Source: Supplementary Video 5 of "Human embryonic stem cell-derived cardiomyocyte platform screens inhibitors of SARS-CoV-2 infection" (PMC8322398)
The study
The authors differentiate human embryonic stem cells (H9 line) into cardiomyocytes, grow them in 96-well plates and expose them to a GFP-expressing, HIV-1-based lentivirus carrying either the SARS-CoV-2 spike protein or, as a control, the VSV-G envelope protein. They use this system to test compounds aimed at host proteins thought to be involved in viral entry.

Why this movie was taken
It is one of a set of five brightfield videos used to check the state of the cells. The other four show cells given 25, 50 or 100 µL of spike-pseudotyped virus, or 100 µL of VSV-G-pseudotyped virus. This one is the control that received no viral particles. It is a single panel of live cells in transmitted light; there is no fluorescent marker, and the pink-brown tint is not a reporter. The frame interval, total duration, magnification and scale are not stated, and no clock or scale bar is visible in the first and last frames.

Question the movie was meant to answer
What contractile activity, if any, do cardiomyocytes without virus show, as a reference for the virus-treated cells?

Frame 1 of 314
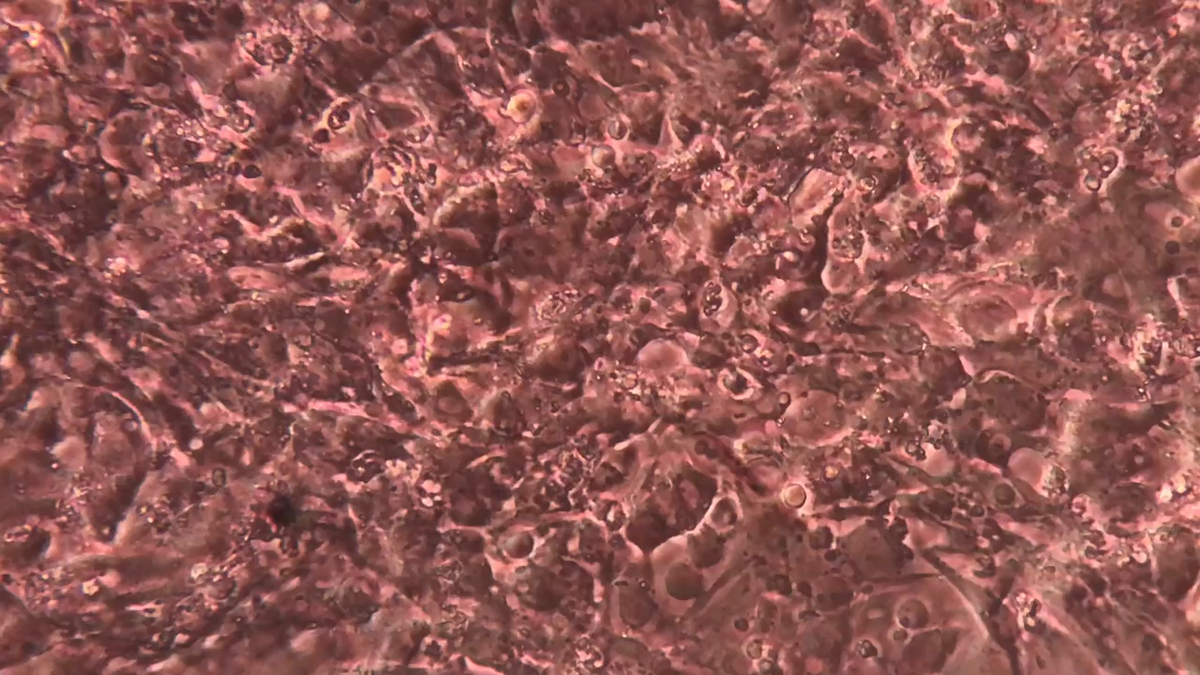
These stem-cell-derived cardiomyocytes form a crowded, attached layer without virus, the baseline against which spike-exposed wells will be judged. Flattened and elongated cells press against one another with almost no bare substrate between them. Rounded, refractile bodies and dark granules or vacuoles lie in and on the layer; they are probably dying cells, debris and lipid- or vacuole-laden cells, common in long-term differentiated cultures, so they cannot be blamed on virus here. Some of the broad, spread cells may be non-myocytes, which brightfield cannot distinguish.

In H9-derived cardiomyocytes generally, pacemaker currents and calcium released from internal stores trigger spontaneous action potentials. Calcium entering through L-type channels releases more from the sarcoplasmic reticulum, binds troponin and lets myosin pull on actin; calcium is then pumped back and the cell relaxes. Gap junctions carry the impulse to neighbours, so a connected sheet can twitch together, while adhesions to the dish and to adjoining cells pull it back.

The movie asks whether this layer contracts, how regularly, and whether its regions are coupled. A single frame cannot tell relaxed from contracted cells; beating would appear as repeated, reversible displacement of cell borders and granules, with passive cells dragged along.

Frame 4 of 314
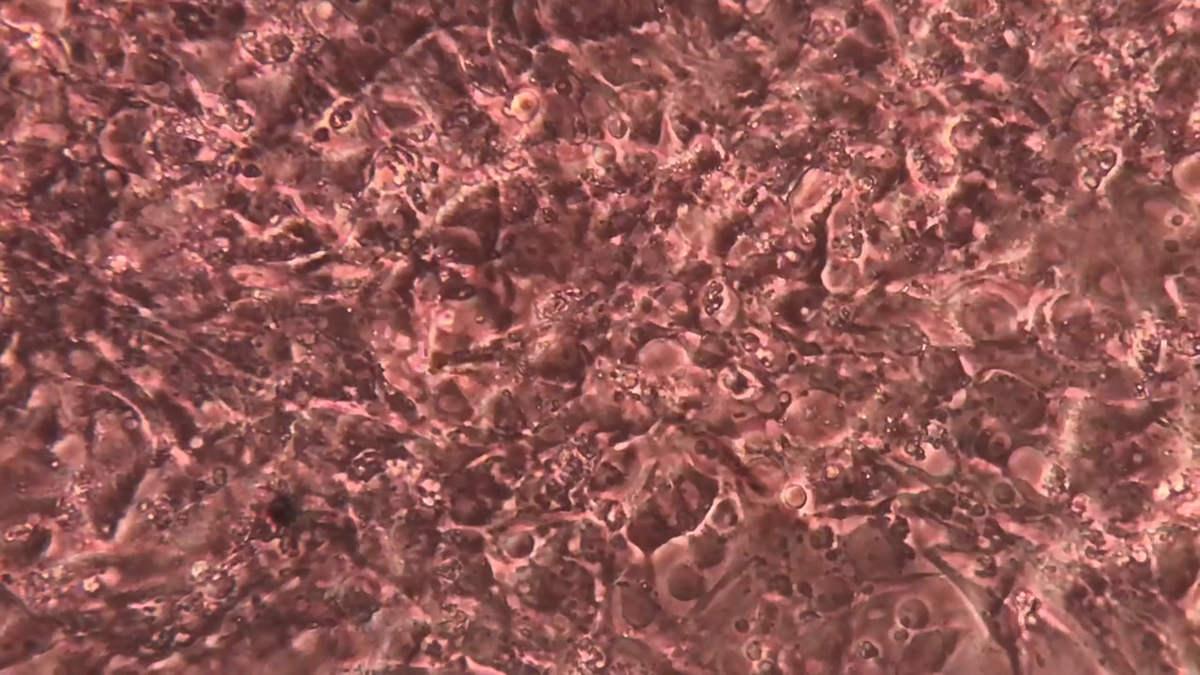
The cardiomyocyte layer is already contracting as the movie opens. From frame 1 to 2 cells across almost the whole field shift together toward the side that holds a smooth, low-contrast patch, and by frame 4 they are moving back. The shifts are small, about 0.2% of the field width for a typical cell and up to about 0.4% near the patch side, so they are easy to miss in stills. The vacuolated cells above the patch are among those that travel farthest, and the broad, folded cell beside it moves too.

Taking the fastest step as the contraction, a shared calcium rise has probably let myosin shorten many myocytes within a frame or two, while adhesions and passive neighbours limit the excursion. Different regions move by different amounts and in somewhat different directions, which a rigid sway of the dish would not produce. Only one pull has been seen, so neither a rhythm nor a pacemaker site can be named. Texture changes inside the smooth patch are mostly image flicker and should not be read as a twitch.

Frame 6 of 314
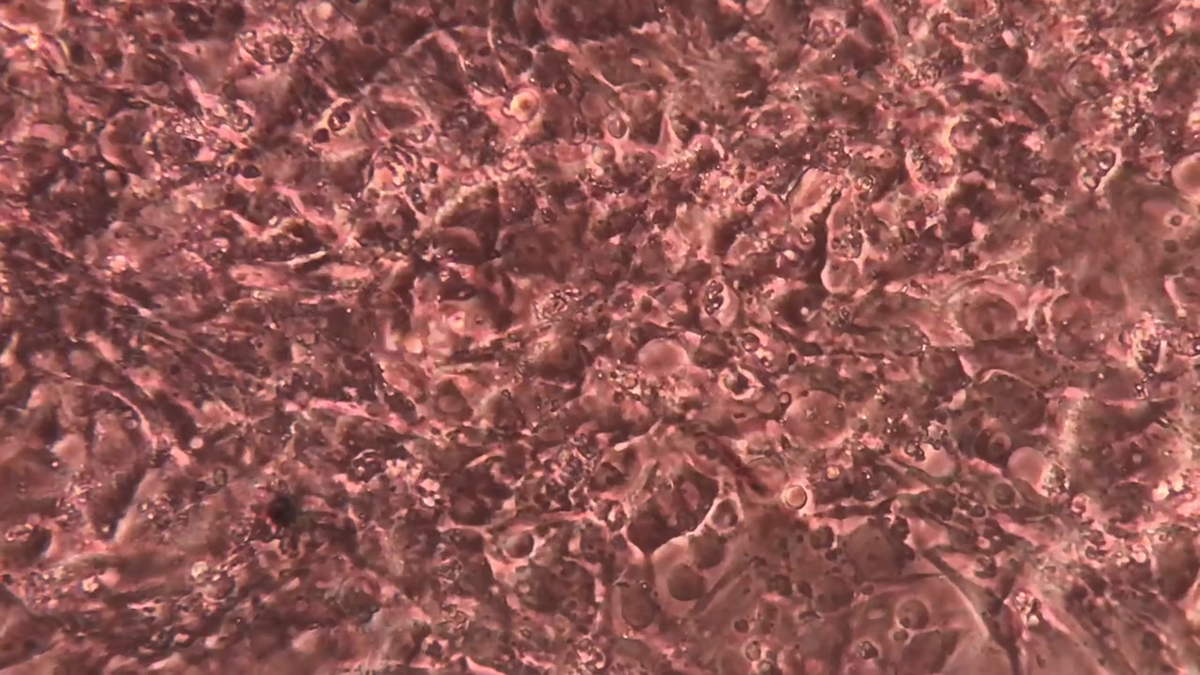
The layer is relaxing after the contraction at frame 2. From frame 4 to 6 cells throughout the field continue back, and those near the patch side, which were drawn farthest, travel the greatest distance. The folded cell and the vacuolated cells above the patch take part, so the movement belongs to the sheet rather than to a small group of cells.

In cardiomyocytes generally, calcium pumped back into stores or exported by the sodium-calcium exchanger frees actin from myosin, and stretched adhesions and neighbours then restore cell length. That sequence fits a return spread over several frames after a pull of one or two, although calcium is not reported here. The return could be partly passive, because a cell tugged by its neighbours recoils when they let go. The rounded body that fades in the smooth patch flickers with the image texture and says nothing reliable about contraction.

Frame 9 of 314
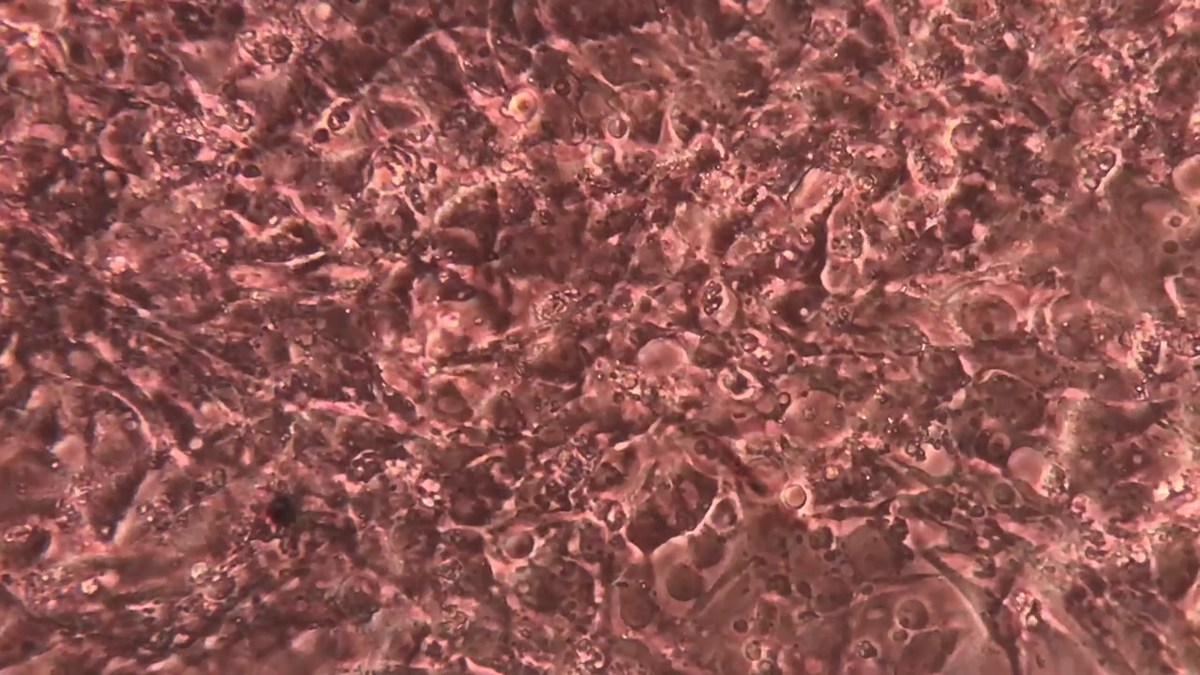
The cells reach the far end of their return at about frames 7–8 and are starting slowly forward again by frame 9. Near the patch side they swing back past the middle of their travel, then creep the other way, while much of the remaining layer moves little. This is the quiet part of the cycle: no fast pull occurs between frames 6 and 9.

The myocytes are probably between action potentials, with calcium low and elastic tension in adhesions and neighbours setting cell position. The slow creep could be recoil in one region as another finishes relaxing, or weak early shortening; brightfield movement cannot separate these. Both the smooth patch and the cluster of bright, rounded bodies nearer the middle lie within the layer that was just displaced, so they need not be separate contractile sites. Dark centres and round bodies that sharpen and fade for a frame are flicker.

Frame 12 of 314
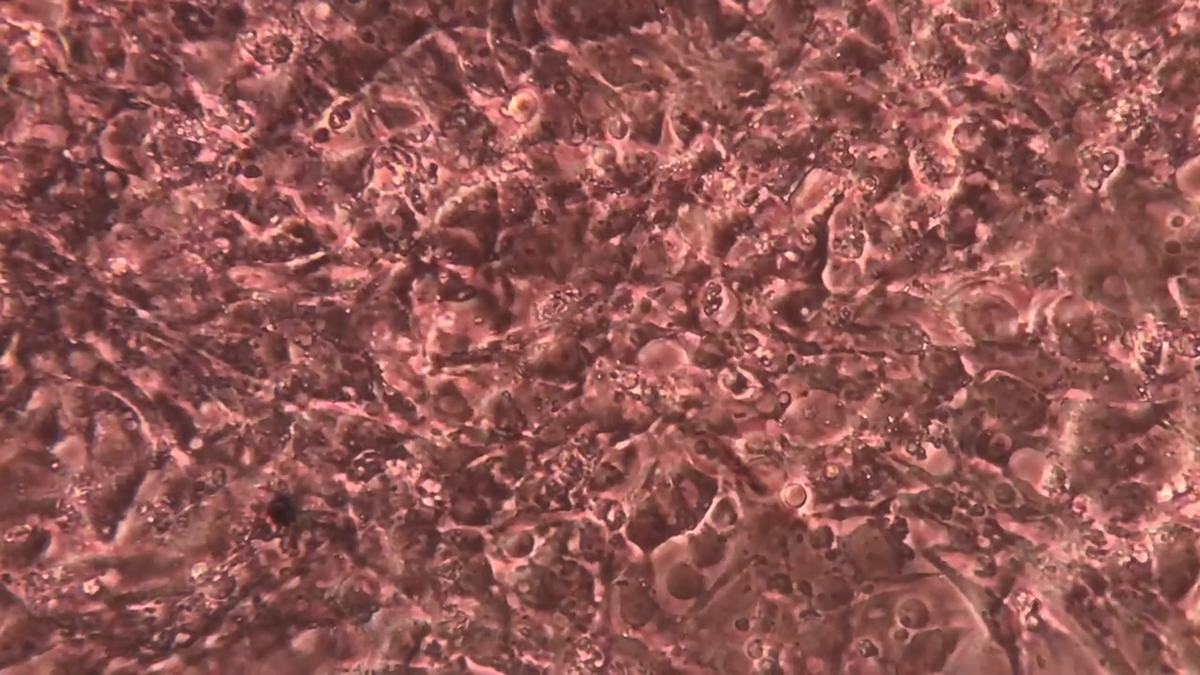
The cardiomyocyte layer contracts for a second time. After creeping forward through frames 9–11, cells across the field jump together from frame 11 to 12, in the same direction and by about as much as at frame 2. Ten frames separate the two contractions. Repeating the whole cycle of pull, return and quiet phase is what a spontaneously beating sheet would do, although two beats cannot yet establish regularity.

Such nearly simultaneous movement suggests that one impulse is reaching many myocytes, probably through gap junctions. Mechanical tugging could also carry the motion into passive cells, and in other stem-cell-derived cardiomyocyte sheets contraction does not always begin in the order of electrical activation (PMC7511828). The vacuolated cells, the folded cell and the cluster nearer the middle all move in this beat, so activity is not confined to the smooth patch. The rounded body emerging there is image flicker, not evidence of a separate twitch.

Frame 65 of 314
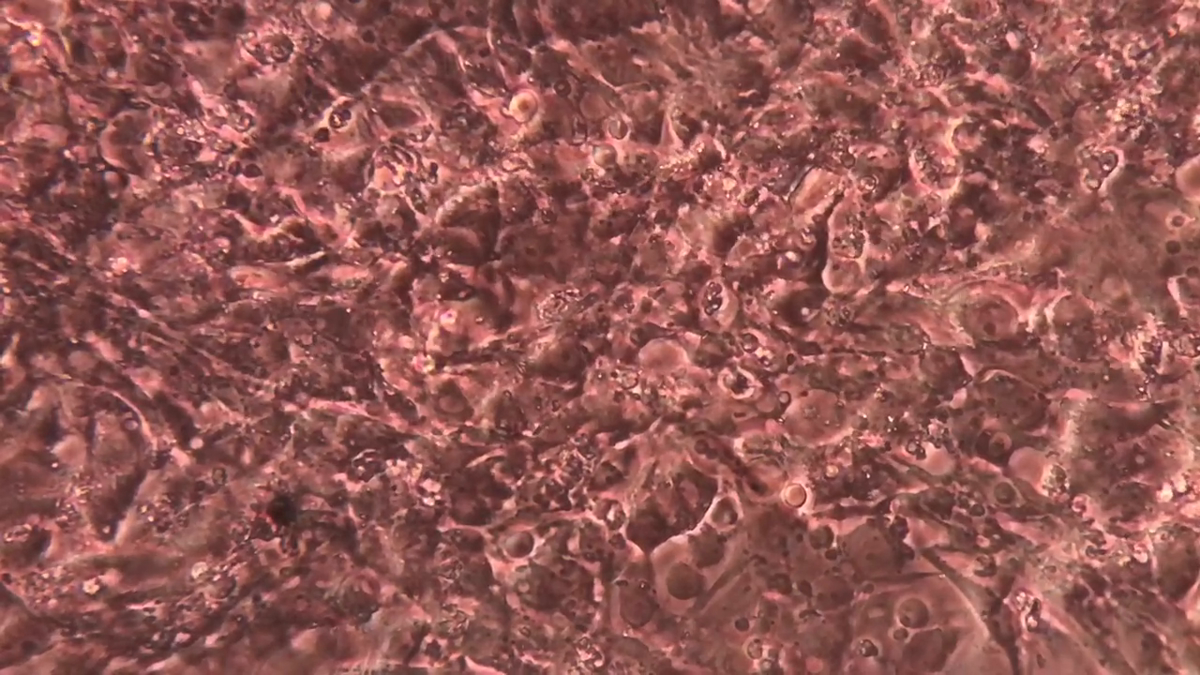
The layer is now beating regularly. After frame 12 it contracts again near frames 23, 34, 44, 55 and 65, one beat every 10 or 11 frames, with no missed or extra contraction. Each beat has the same form: a fast pull toward the patch side, a return over about five frames, then slow repositioning. The size of the pull stays almost constant. Frame 65 falls at the peak of a contraction, as frame 12 did, so those two stills look alike despite the motion between them.

Regular spacing suggests a stable pacemaker source and enough coupling to recruit the sheet at each cycle. The source cannot be located from movement alone. The folded cell, the vacuolated cells and the cluster nearer the middle share the beat, while some cells far from the patch travel less than half as far, perhaps because they are stiffly attached or are non-myocytes. No cell visibly detaches or newly rounds up. Flicker in the smooth patch fades over this interval.

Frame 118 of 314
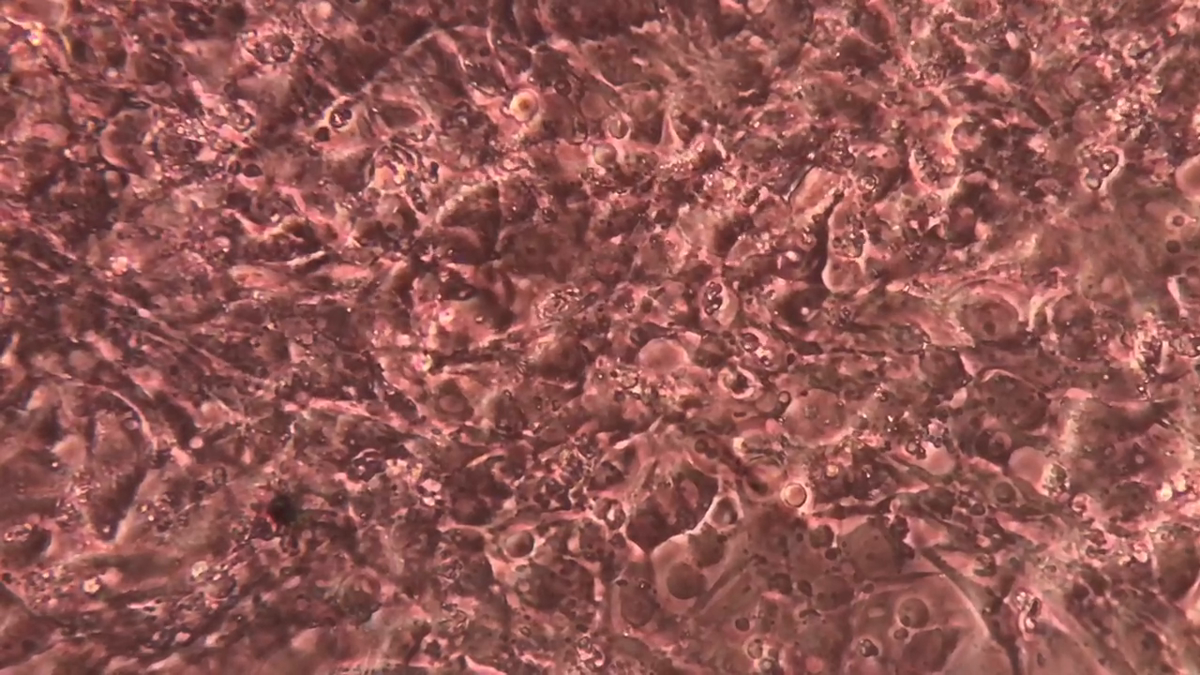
The cardiomyocytes keep the same steady rhythm, contracting near frames 76, 86, 97, 107 and 118. The interval is still 10 or 11 frames and the typical pull is unchanged, so the layer shows neither fatigue nor irregular beating. Frame 118 again falls at a contraction peak, which is why it resembles frame 65.

Cells on the patch side start their fast pull up to about a frame earlier than cells on the opposite side. That order could reflect an impulse spreading across the sheet, but early shortening near the patch could also tug its neighbours, and a delay this close to one frame cannot give a conduction speed. Cells near the patch also travel farthest.

Inside the smooth patch, pale material becomes brighter without interrupting the beat. Cell borders, vacuolated cells and refractile bodies return to place after each contraction, with no new rounding or detachment.

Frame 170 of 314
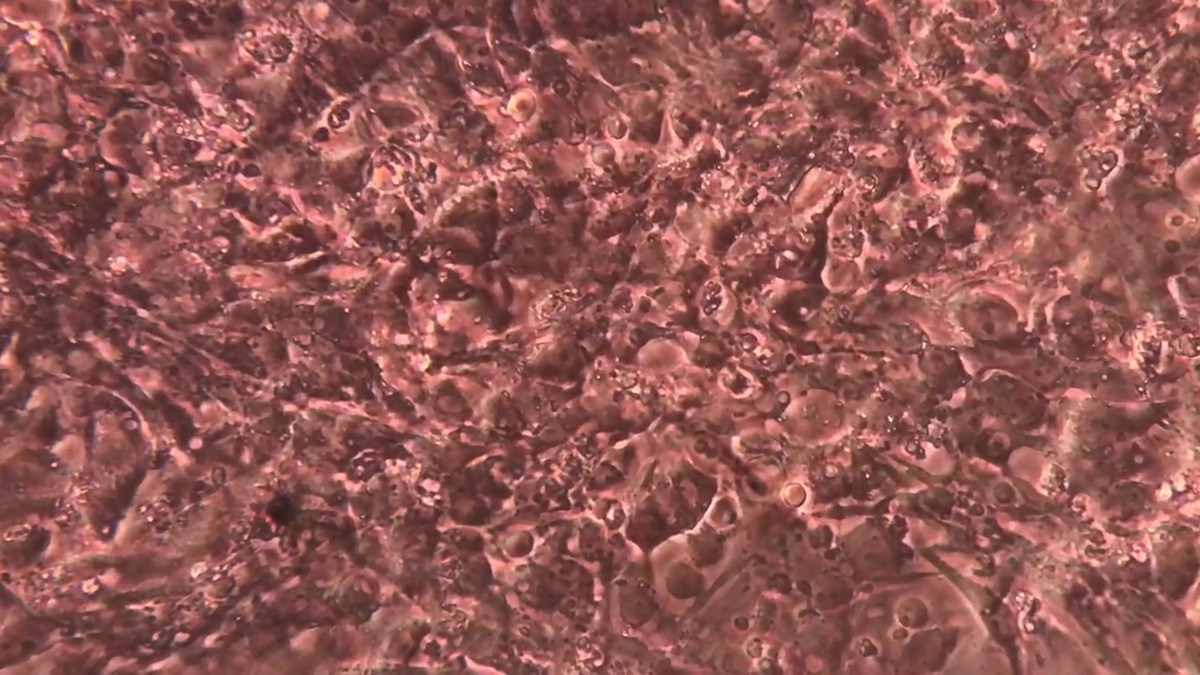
The layer goes on beating without interruption, with contractions near frames 128, 139, 150 and 160 and the next pull beginning by frame 170. Rate and amplitude match the earlier intervals. Movement still spans the field rather than the smooth patch alone, and the folded cell and vacuolated cells take part, which argues for a coupled or at least synchronously driven sheet.

A second, slower process is now visible in the patch. Pale, blurred material begins to slide one way over the beating cells, and a darker zone opens behind it beside a pale round body. Fine structures beneath stay in place, beating on the spot and faintly visible through the pale material. Loose debris or a detached cell sheet lying above the layer is therefore more likely than contraction as the cause. A slowly retracting cell process remains possible.

Neighbouring borders hold their resting positions, with no visible damage.

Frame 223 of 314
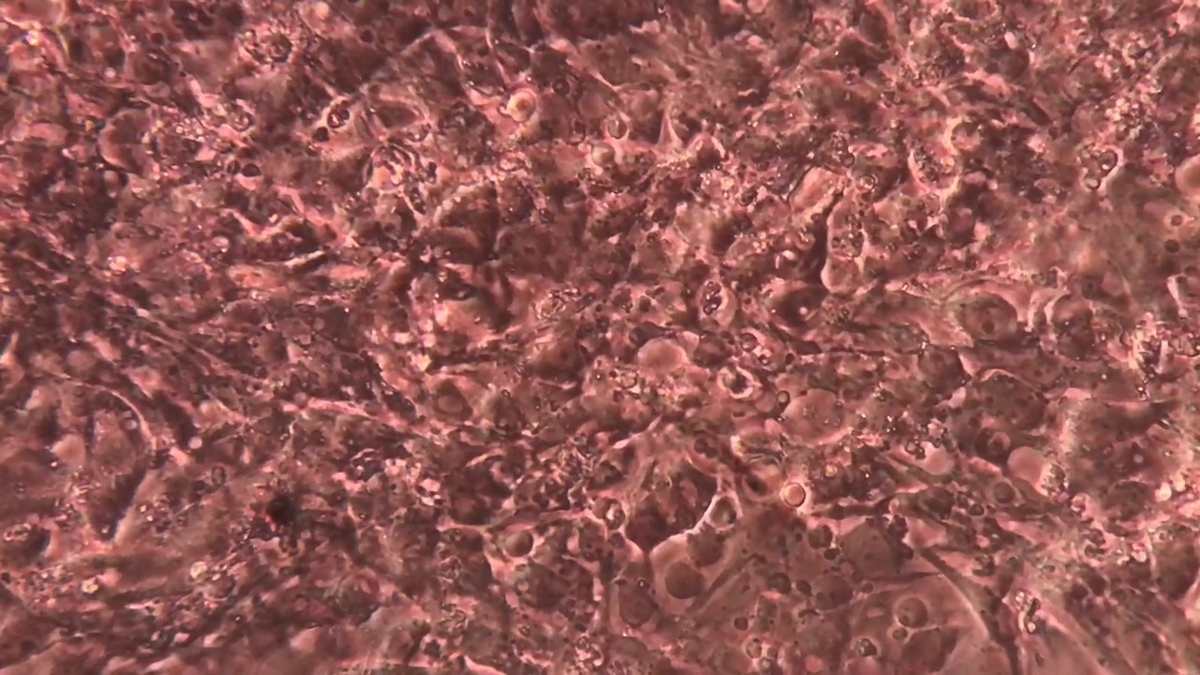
The virus-free cells continue to beat steadily, contracting near frames 171, 181, 192, 203 and 213 and starting the next pull at frame 223. The strength of each pull is unchanged, so calcium cycling and coupling are probably stable over this interval, although only movement is seen.

Over the smooth patch the pale material slides farther, by roughly 1% of the field width, and the darker zone behind it widens. This displacement is several times the excursion of a typical cell and does not reverse with each beat. The cells below still move in time with the sheet, so the material is probably above them and loosely attached.

The folded cell and the vacuolated cells are pulled and released at every beat, then settle in the same places. Vacuoles and debris therefore coexist with regular contraction in this untreated culture, and the layer shows no new rounding or detachment.

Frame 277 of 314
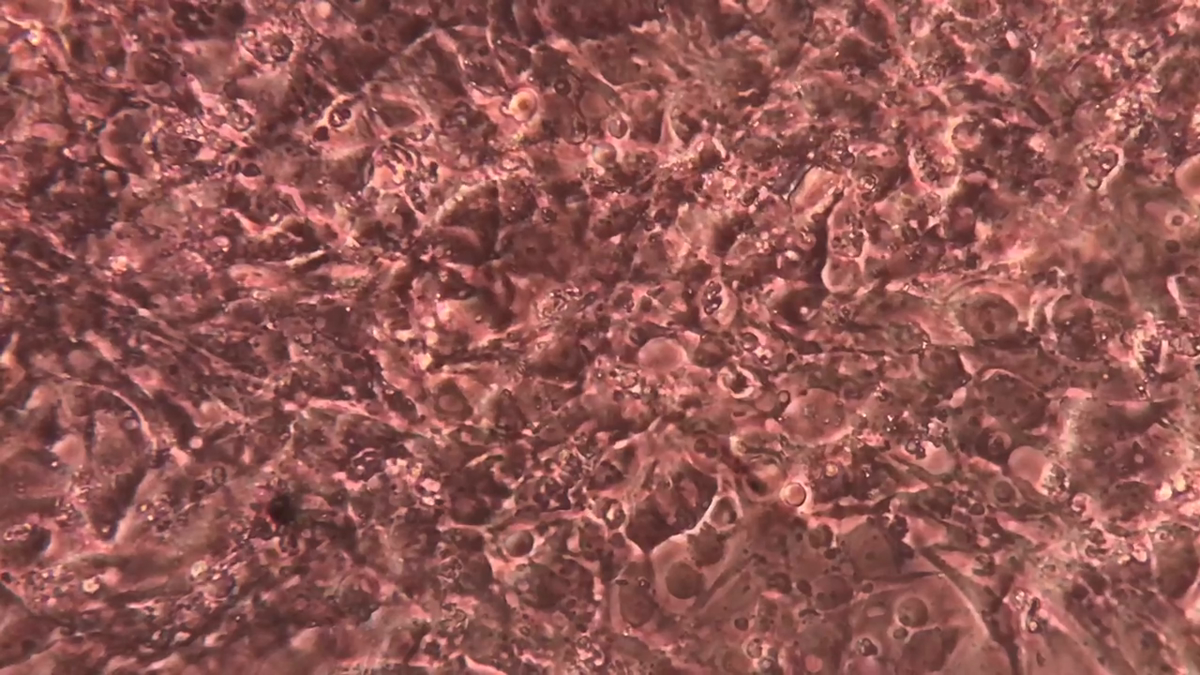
The cardiomyocytes contract near frames 224, 234, 245, 256, 266 and 277, still one beat every 10 or 11 frames and with the same typical pull. Frame 277 is at a contraction peak, exactly five beats after frame 224, so comparison with stills taken near that frame would hide the rhythm.

The movement stays organised across the field. Cells near the patch side are drawn farthest, those far from it move less, and all return before the next beat. Persistent differences in excursion probably reflect where the strongest myocytes lie and how firmly each region is attached; they do not by themselves reveal non-conducting cells.

The pale material over the patch keeps creeping the same way, leaving the round body beside it lying in a wider dark zone. That body is being uncovered gradually rather than lifted and dropped by twitches. The vacuolated and refractile cells show no new rounding or detachment.

